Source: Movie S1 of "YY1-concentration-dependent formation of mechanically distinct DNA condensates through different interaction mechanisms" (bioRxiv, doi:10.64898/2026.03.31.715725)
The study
The authors use purified human YY1, whole or with regions deleted, and single-molecule DNA curtains to ask how its zinc fingers and disordered regions act on long DNA at different protein concentrations. There are no cells; everything is in a flowcell.

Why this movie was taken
It is cited with the experiment in which wild-type YY1 is used at 100 nM. Lambda-phage DNA molecules (about 48.5 kb) are each tethered by one end to a fluid lipid bilayer and aligned along nanofabricated chromium barriers; buffer flow stretches them. Green is DNA stained with YOYO-1, seen by total internal reflection fluorescence; YY1 itself is not shown in a separate colour. Single panel. The printed clock runs from 0 to 610 s, about 10 s per frame. No scale bar is visible. In this experiment the buffer flow is stopped after YY1 is added; the exact moment in the movie is not stated.

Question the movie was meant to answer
Does the arrangement of the DNA molecules change over time with 100 nM YY1, and if so, how?

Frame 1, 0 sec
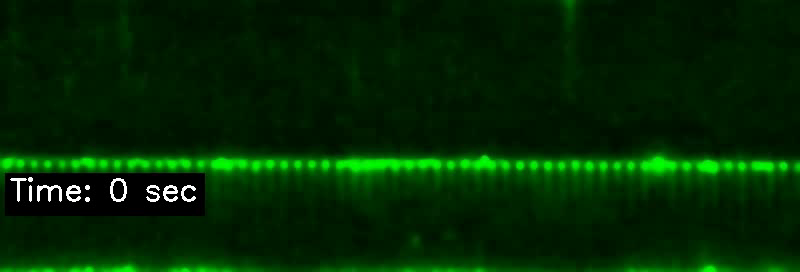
The system is an array of lambda DNA molecules meeting YY1, a transcription factor that binds DNA through four C-terminal zinc fingers and carries long disordered regions. In other work, YY1 forms dimers or oligomers [PMC8996997] and phase-separates in leukaemia cells [PMC9691727]. A role in joining enhancers to promoters has been proposed, although rapid YY1 depletion changed such contacts little [PMC9729117]. Here there is no chromatin and no other protein, so any compaction or joining should come from YY1, DNA and their physical setting. Each DNA end is anchored to a lipid that can diffuse in the bilayer. Flow pushes the molecules against the chromium barrier and stretches them; without flow, they can coil up, drift and meet. The experiment asks whether 100 nM YY1 then holds neighbouring molecules together.

At the start, the DNA is lined up, with YOYO-1 marking evenly spaced spots at the barrier, as expected if molecules sit in separate nanofabricated positions. Flow is probably still running, because the tails point downstream and faint streaks lie along the flow upstream of the row. Yet most signal is packed near the tethered ends. In the companion 10 nM movie the tails fade about three times farther from the barrier, so 100 nM YY1 has probably already compacted these molecules, though slower flow could also shorten them. A few spots merge with their neighbours, which could be crowded loading or early bridging.

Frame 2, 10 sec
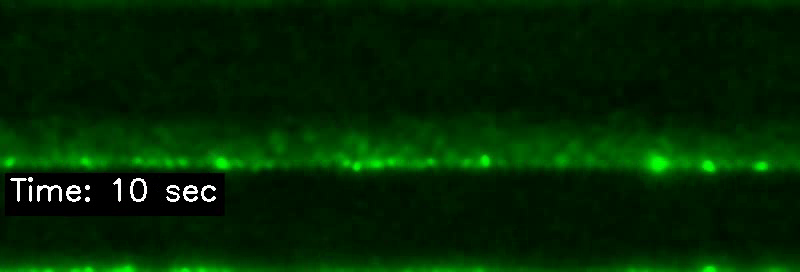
The DNA has been released from the barrier, most likely because flow stopped between these two frames. With no drag holding them, the lipid-anchored ends can diffuse back into open bilayer and the molecules recoil. The regular row of YOYO-1 spots has mostly dissolved, and the short tails on the downstream side are gone. A dim, grainy band of DNA now lies on the opposite, upstream side, with a sharp edge where the chromium still blocks lipid diffusion. The spread within 10 s fits free lipid diffusion, though a brief backflow could have helped. The dimming probably reflects DNA spreading out and coils fluctuating partly beyond the evanescent field.

The earlier tails therefore look like flow-extended DNA, and most neighbours were not yet locked together. Several bright spots stay at their original places along the barrier. They may be DNA stuck to the chromium or surface, or YY1-held clusters; their immobility favours sticking. Lasting bridging cannot yet be judged.

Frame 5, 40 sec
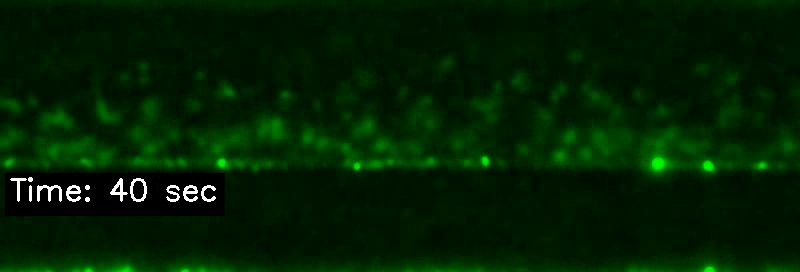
The freed DNA keeps spreading upstream through the bilayer and, as it spreads, resolves from a haze into separate patches. The haze thins first; distinct YOYO-1 patches then appear and brighten, some now well away from the barrier, while DNA remains densest beside it. That gradient fits diffusion from a line source, though residual backflow could add to it. The sharp downstream edge shows that chromium still confines the lipid anchors.

Dilution alone could reveal individual coils, but it would not readily explain the patches getting brighter. Probably YY1 is compacting coils or drawing them deeper into the evanescent field, and some of the larger, irregular or curved patches may hold several molecules joined together. DNA settling onto the bilayer could look similar. No merger can be followed securely at 10 s per frame.

The brightest barrier spots have not moved, which strengthens the reading that they are stuck; the fainter line of DNA between them has dimmed somewhat.

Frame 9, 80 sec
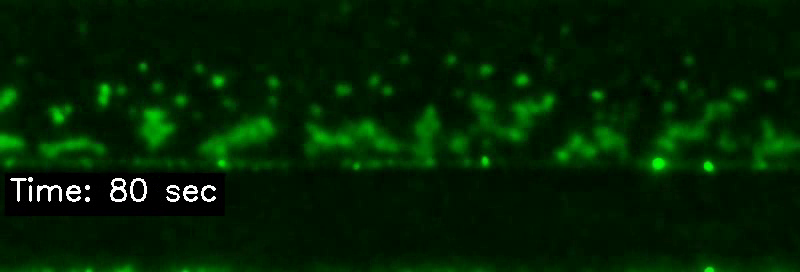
The DNA has stopped spreading and is condensing into shared clusters, the first strong sign that neighbouring molecules hold together. Between 40 and 60 s, the hazy YOYO-1 patches beside the barrier join into large, irregular masses with dark gaps between them. From 60 to 80 s these masses mostly keep their places while tightening and brightening; one changes from a loose, ring-like patch to a compact, filled body. Free diffusion or settling alone would not gather DNA and empty the surrounding bilayer, so YY1 probably bridges the molecules, though this movie has no protein-free control.

Local density seems to set the outcome. Near the barrier, coils overlap and can form networks; farther upstream, sparse DNA sharpens into small, separate spots, probably single molecules or a few, compacted. The clusters stay elongated and branched rather than rounding up, suggesting a crosslinked, slowly relaxing network. Their many lipid anchors could also slow movement.

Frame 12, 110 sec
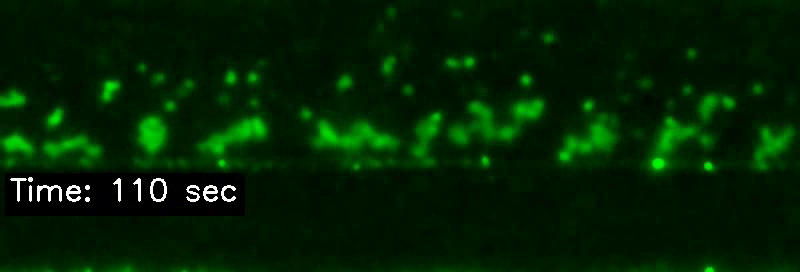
The DNA gathered into clusters is becoming denser at the surface, with more signal arriving than simple contraction could supply. The YOYO-1 signal summed over the open bilayer rises by about a quarter between 80 and 110 s, so DNA is probably also being drawn down from beyond the evanescent field, as expected if YY1 keeps adding contacts between coils already in reach. Settling onto the bilayer would look similar. The large clusters keep their places. The diagonal one narrows clearly, its bright footprint shrinking by about a quarter, and one lobed mass smooths stepwise into a compact oval, so the network can still rearrange. The long, branched ones brighten but barely shrink, perhaps because they hold more crosslinks or more lipid anchors. In the right-hand branched chain, an upper piece pulls away as its connection thins, so tension or chance motion may part weak links.

The small upstream coils remain mobile, so the bilayer is still fluid and the large clusters' stillness is not a frozen surface. Two pairs of coils draw steadily closer without yet merging. A faint DNA bridge could be reeling them in, but chance diffusion is also possible.

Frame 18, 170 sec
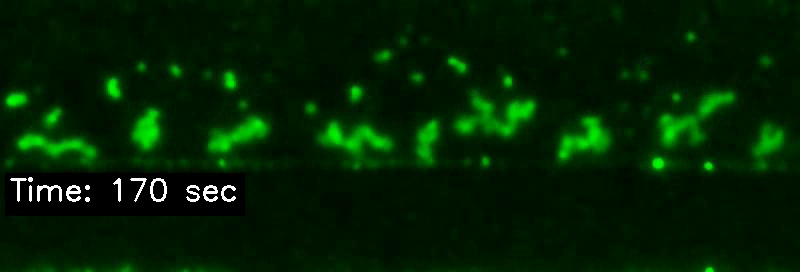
Already condensed DNA bodies now join one another, so clusters grow by fusion as well as by gathering loose coils. At the left, two elongated clusters drift together, touch end to end at about 140 s and remain one continuous chain. The neighbouring oval takes up a small coil, which persists as a knob on its top. Both close pairs upstream also end up joined, one after touching at 130 s and separating again by 140 s. That favours chance encounters that sometimes stick over steady reeling, though a slack DNA link remains possible.

In the right-hand branched cluster, the upper piece takes in a small neighbour at about 130 s, stays nearly detached from the lower mass until 140 s, then regains a continuous link by 170 s. A link that has thinned can therefore re-form while the partners stay close, perhaps helped by a strand too faint to see.

YY1 on the compacted DNA probably still offers free contacts for bridging. Joined bodies keep their chain or knobbed shapes for tens of seconds, which fits a crosslinked, gel-like network better than fast liquid coalescence, although lipid anchors may also slow relaxation.

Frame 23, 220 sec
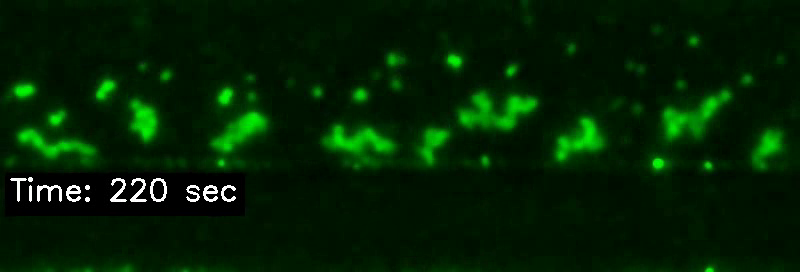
The DNA network has moved from rapid joining to a slower phase, in which linked bodies flex and turn but rarely merge. No two large clusters join over these 50 s. The dark gaps between them persist, probably because nearby partners have been used up and large, many-anchored clusters diffuse slowly.

They are not frozen, however. The left-hand chain stays continuous as its bends shift, and the oval's knob moves progressively from its upper right to its upper left without being absorbed, so the whole body may be turning. Upstream, a two-lobed body swings through a large angle and keeps its form, arguing against surface sticking. YY1 contacts therefore seem to hold DNA firmly together while leaving the assembly flexible.

Some remodelling continues: the right-hand branched cluster fills in its lower part but keeps its long arm, and one elongated upstream body becomes a compact spot by 220 s. Tighter YY1 bridging could explain that spot, but so could tilting out of the bilayer plane.

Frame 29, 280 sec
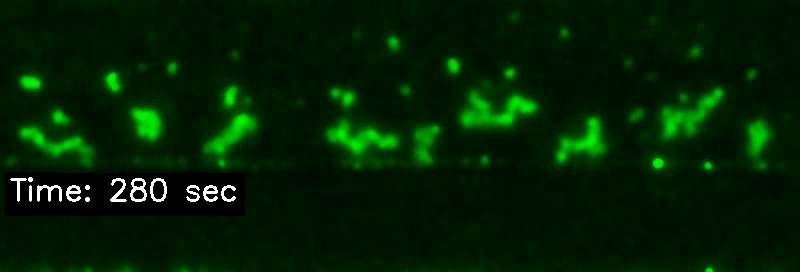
The clusters are in a slow remodelling phase: the large ones keep to themselves while the bodies flex, and only small, mobile coils still meet. No two large clusters merge, and the DNA-poor gaps between them persist, as expected once nearby partners are used up.

Within the oval, the knob loses its neck by about 260 to 270 s and shows only as a blunt corner. Its DNA may have been drawn partly in, but turning or bending of the body could equally hide the neck, so this is not yet evidence of liquid-like absorption. The left-hand chain bends more sharply near its barrier end but stays continuous, so its links remain flexible.

Upstream of the central clusters, a small coil closes on a brighter one until they touch at 280 s. Another coil nears the diagonal cluster around 260 to 270 s, then separates more clearly, so not every close approach leads to lasting joining.

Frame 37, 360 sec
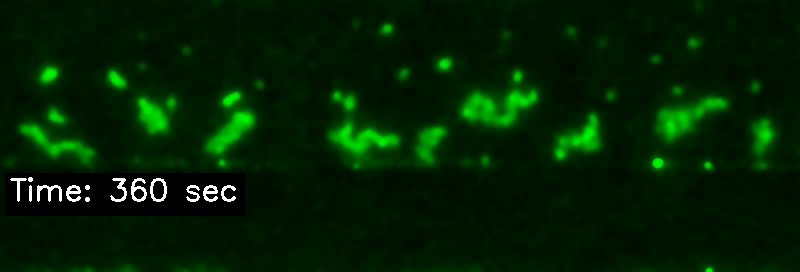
The clusters have reached a persistent arrangement: the large DNA bodies stay separate for these 80 s, while thermal motion keeps reshaping and turning them. The right-hand branched cluster fills the notches in its lower mass yet keeps its arm, and the central cluster closes its open left side, briefly appearing ring-like. Contacts are probably still forming within the bodies, but without rounding them into droplets. The left-hand chain stays continuous while flexing, and a short body upstream of the diagonal cluster rotates progressively with little change in length.

The central pair of coils that touched at 280 s separates clearly by about 300 s, then approaches again by 360 s, so that contact was not a lasting join. An unseen slack DNA link could explain the return, as could chance diffusion. The oval lengthens, its blunt corner becoming a tapered tip, so DNA joined at its edge has probably kept its own shape rather than being absorbed. YY1 bridges therefore probably hold large bodies durably, while brief encounters between small coils remain reversible.

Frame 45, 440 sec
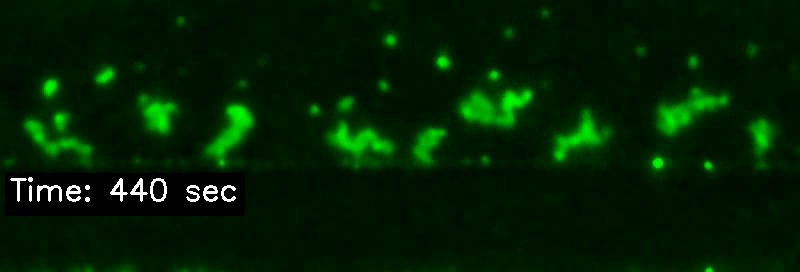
Joining resumes on a small scale: large clusters still do not merge with each other, but three of them capture small bodies that have lingered beside them. The short body upstream of the diagonal cluster swings round and touches its upper end at about 380 to 390 s; from 400 to 440 s the YOYO-1 signal is continuous, forming a hooked head. The oval gains the small coil at its upstream right by 400 s, which persists as a projection. The right-hand branched cluster takes in the coil above its arm at about 410 s and keeps it as a bump. Each partner had stayed close before joining, so lasting attachment may depend on repeated encounters until enough YY1 contacts form.

Contact can also be mobile. A dim coil meets the upper arm of the three-armed cluster at about 380 s, and what is probably the same coil then sits progressively farther down its right side until 440 s, as if weak bonds break and re-form. Proximity alone is still not enough: the two coils upstream of the central-left cluster, nearly touching at 360 s, move well apart by 440 s, and a coil beside the wide central cluster stays separate. That cluster's ring-like gap fills in, while the left-hand chain bends more sharply without breaking. The captured DNA keeps its angular outline, favouring a flexible crosslinked network over a liquid droplet.

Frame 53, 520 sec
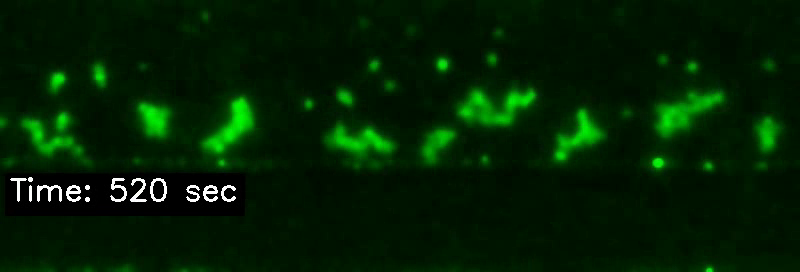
The assembly remains in its slow phase: no two large clusters merge, and most change is flexing within bodies already joined. The oval beside the left-hand chain shows this best: its upper-left knob flattens by about 460 to 480 s, stands out again at 500 s, and the notch below its right-hand projection then fills, giving an angular block by 520 s. Its summed YOYO-1 signal stays nearly constant and its area shrinks by less than a tenth, so turning or bending explains these changes at least as well as new YY1 contacts.

The diagonal cluster keeps its hooked head and the right-hand branched cluster keeps the bump on its arm, supporting durable joins. In contrast, the dim coil at the right of the three-armed cluster separates by 460 s, after roughly 70 s at its edge, and stays apart, so a weak edge contact can fail, if it was a true bond. The small coil beside the left-hand chain turns repeatedly and nearly touches the bending chain by 520 s without clearly joining. Two short bodies upstream also keep rotating, so the bilayer remains fluid.

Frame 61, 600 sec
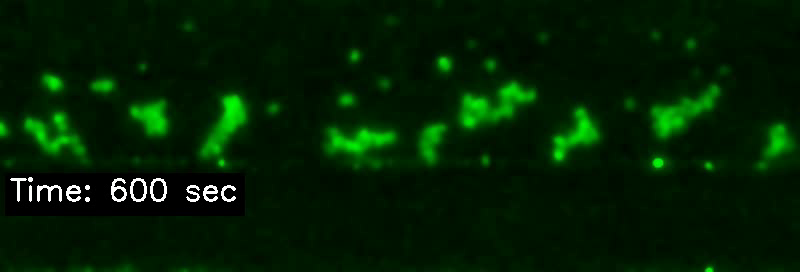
The DNA ends the interval in separate, lasting clusters that still flex and exchange brief contacts with small coils. No large bodies merge or break apart over these 80 s, so YY1 bridges probably hold each network together while their slow diffusion keeps them apart.

Edge contacts remain weaker. A dim coil between the three-armed and right-hand branched clusters reaches the branched cluster's edge at about 530 s and merges with its outline by 560 s. It lets go by 580 s, touches again at 590 s, and is well away at 600 s. Forty seconds of contact is therefore not always enough to secure a join, although the quick return suggests weak, repeated binding or a slack link. The small coil beside the left-hand chain looks more continuous with it at 590 and 600 s, too recent to call lasting. Another approaches the diagonal cluster from about 550 s without touching; drift or a slack link could explain that.

The angular block's upper-left knob projects again, so DNA joined at its edge has kept its identity within a flexible body instead of being absorbed as in a fast-fusing droplet. Small bodies still rotate, showing that the bilayer remains fluid.

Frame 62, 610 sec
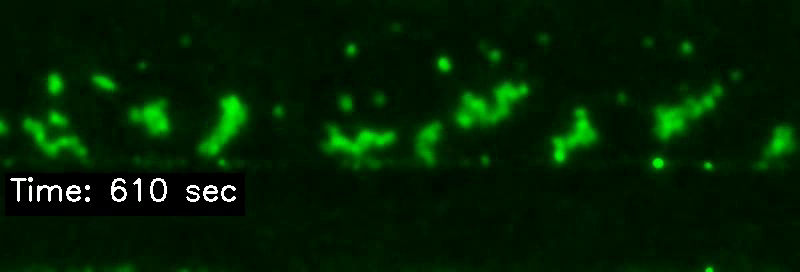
The system ends with its DNA held in separate, lasting clusters, and these last 10 s bring only flexing, rotation and the loosening of a weak contact. No large bodies merge or break. The wide central cluster deepens the bend between its two halves and its left lobes spread slightly, yet the YOYO-1 signal stays continuous, as expected for a flexible network held at many points. Both short upstream bodies turn, so the bilayer is still fluid. The coil that left the right-hand branched cluster remains apart, and the one near the diagonal cluster moves slightly away without having touched. The small coil beside the left-hand chain turns and the signal linking them fades, so that contact was probably not a lasting join.

Over the whole movie, an ordered row of molecules became shared clusters, mostly within about 170 s, followed by slow remodelling. With 100 nM YY1, this fits bridging between DNA molecules, with crosslinks and lipid anchors probably preventing rounding into droplets. After the same release at 10 nM, the companion movie shows mostly small spots, so flow stop alone does not produce these networks. A protein-free control would still be needed to assign the joining to YY1.

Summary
YY1 binds DNA through its zinc fingers; if bound proteins also contact each other or a second DNA, they can join molecules. Here lambda DNA, tethered to mobile lipids, starts as an ordered row at the barrier (0 s), with tails about three times shorter than in the companion 10 nM movie, so it is probably already partly compacted. By 10 s it recoils and spreads upstream, most likely because flow stopped, so most neighbours were not yet firmly joined. Between 40 and 80 s, hazy YOYO-1 signal gathers into large irregular clusters near the barrier and small spots farther upstream, while the bilayer between them empties. Signal over the open bilayer rises by roughly 60% from 40 to 110 s, so DNA is also probably drawn down toward the surface. Some elongated bodies join end to end by about 170 s. From about 220 to 610 s, large clusters flex and reshape but neither merge with each other nor break apart. Between about 380 and 410 s, three of them (diagonal, oval and right-hand branched) capture small bodies, while other contacts fail. YY1 bridging probably holds the networks together; crosslinks and lipid anchors may keep them branched.

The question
Yes, the arrangement changes: a regular row of molecules becomes several irregular, multi-molecule clusters plus small mobile coils. The 0, 80 and 220 s frames show the conversion; 440 and 610 s show that the clusters last. The movie answers clearly whether and how the DNA rearranges, but only partly why. Persistent joining fits YY1 bridging between molecules, because free diffusion should disperse DNA. The companion 10 nM movie supports this: the same release leaves haze at 80 s, then mostly small spots upstream and along the barrier, with very few large bodies. However, YY1 is not visible here, a protein-free or deletion control was not seen, and two movies may differ in more than YY1. The movie cannot show which YY1 region acts, or whether YY1 forms condensates on the DNA.

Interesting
1. Clusters stay branched for over 400 s yet bend and turn, and a knob joined to the oval at its edge, or one at the same corner, is still distinct at the end. This could mean a flexible, gel-like network, or lipid anchors resisting rounding. The shape persistence is clear, its cause uncertain. Photobleaching labelled YY1, raising salt, or cutting DNA from its anchors would help separate these.

2. Large networks form near the barrier, where DNA is dense, while sparse upstream DNA becomes small spots. At 10 nM even dense DNA makes few networks, so bridging may need both crowded DNA and enough YY1. I am moderately confident, because the number of molecules per spot is unknown. Varying tether density and YY1 concentration, and calibrating YOYO-1 intensity per molecule, would test this.

3. Some contacts last, whereas others fail after tens of seconds. A coil captured by the right-hand branched cluster at 410 s stays for at least 100 s, but a dim coil leaves the three-armed cluster by 460 s after about 70 s in contact, and another leaves the right-hand branched cluster, returns briefly, and leaves again between 580 and 600 s. Stable joining may need several YY1 contacts to accumulate. Confidence is low, since touching may not mean binding. Faster imaging of differently labelled DNAs across YY1 concentrations would measure contact lifetimes.

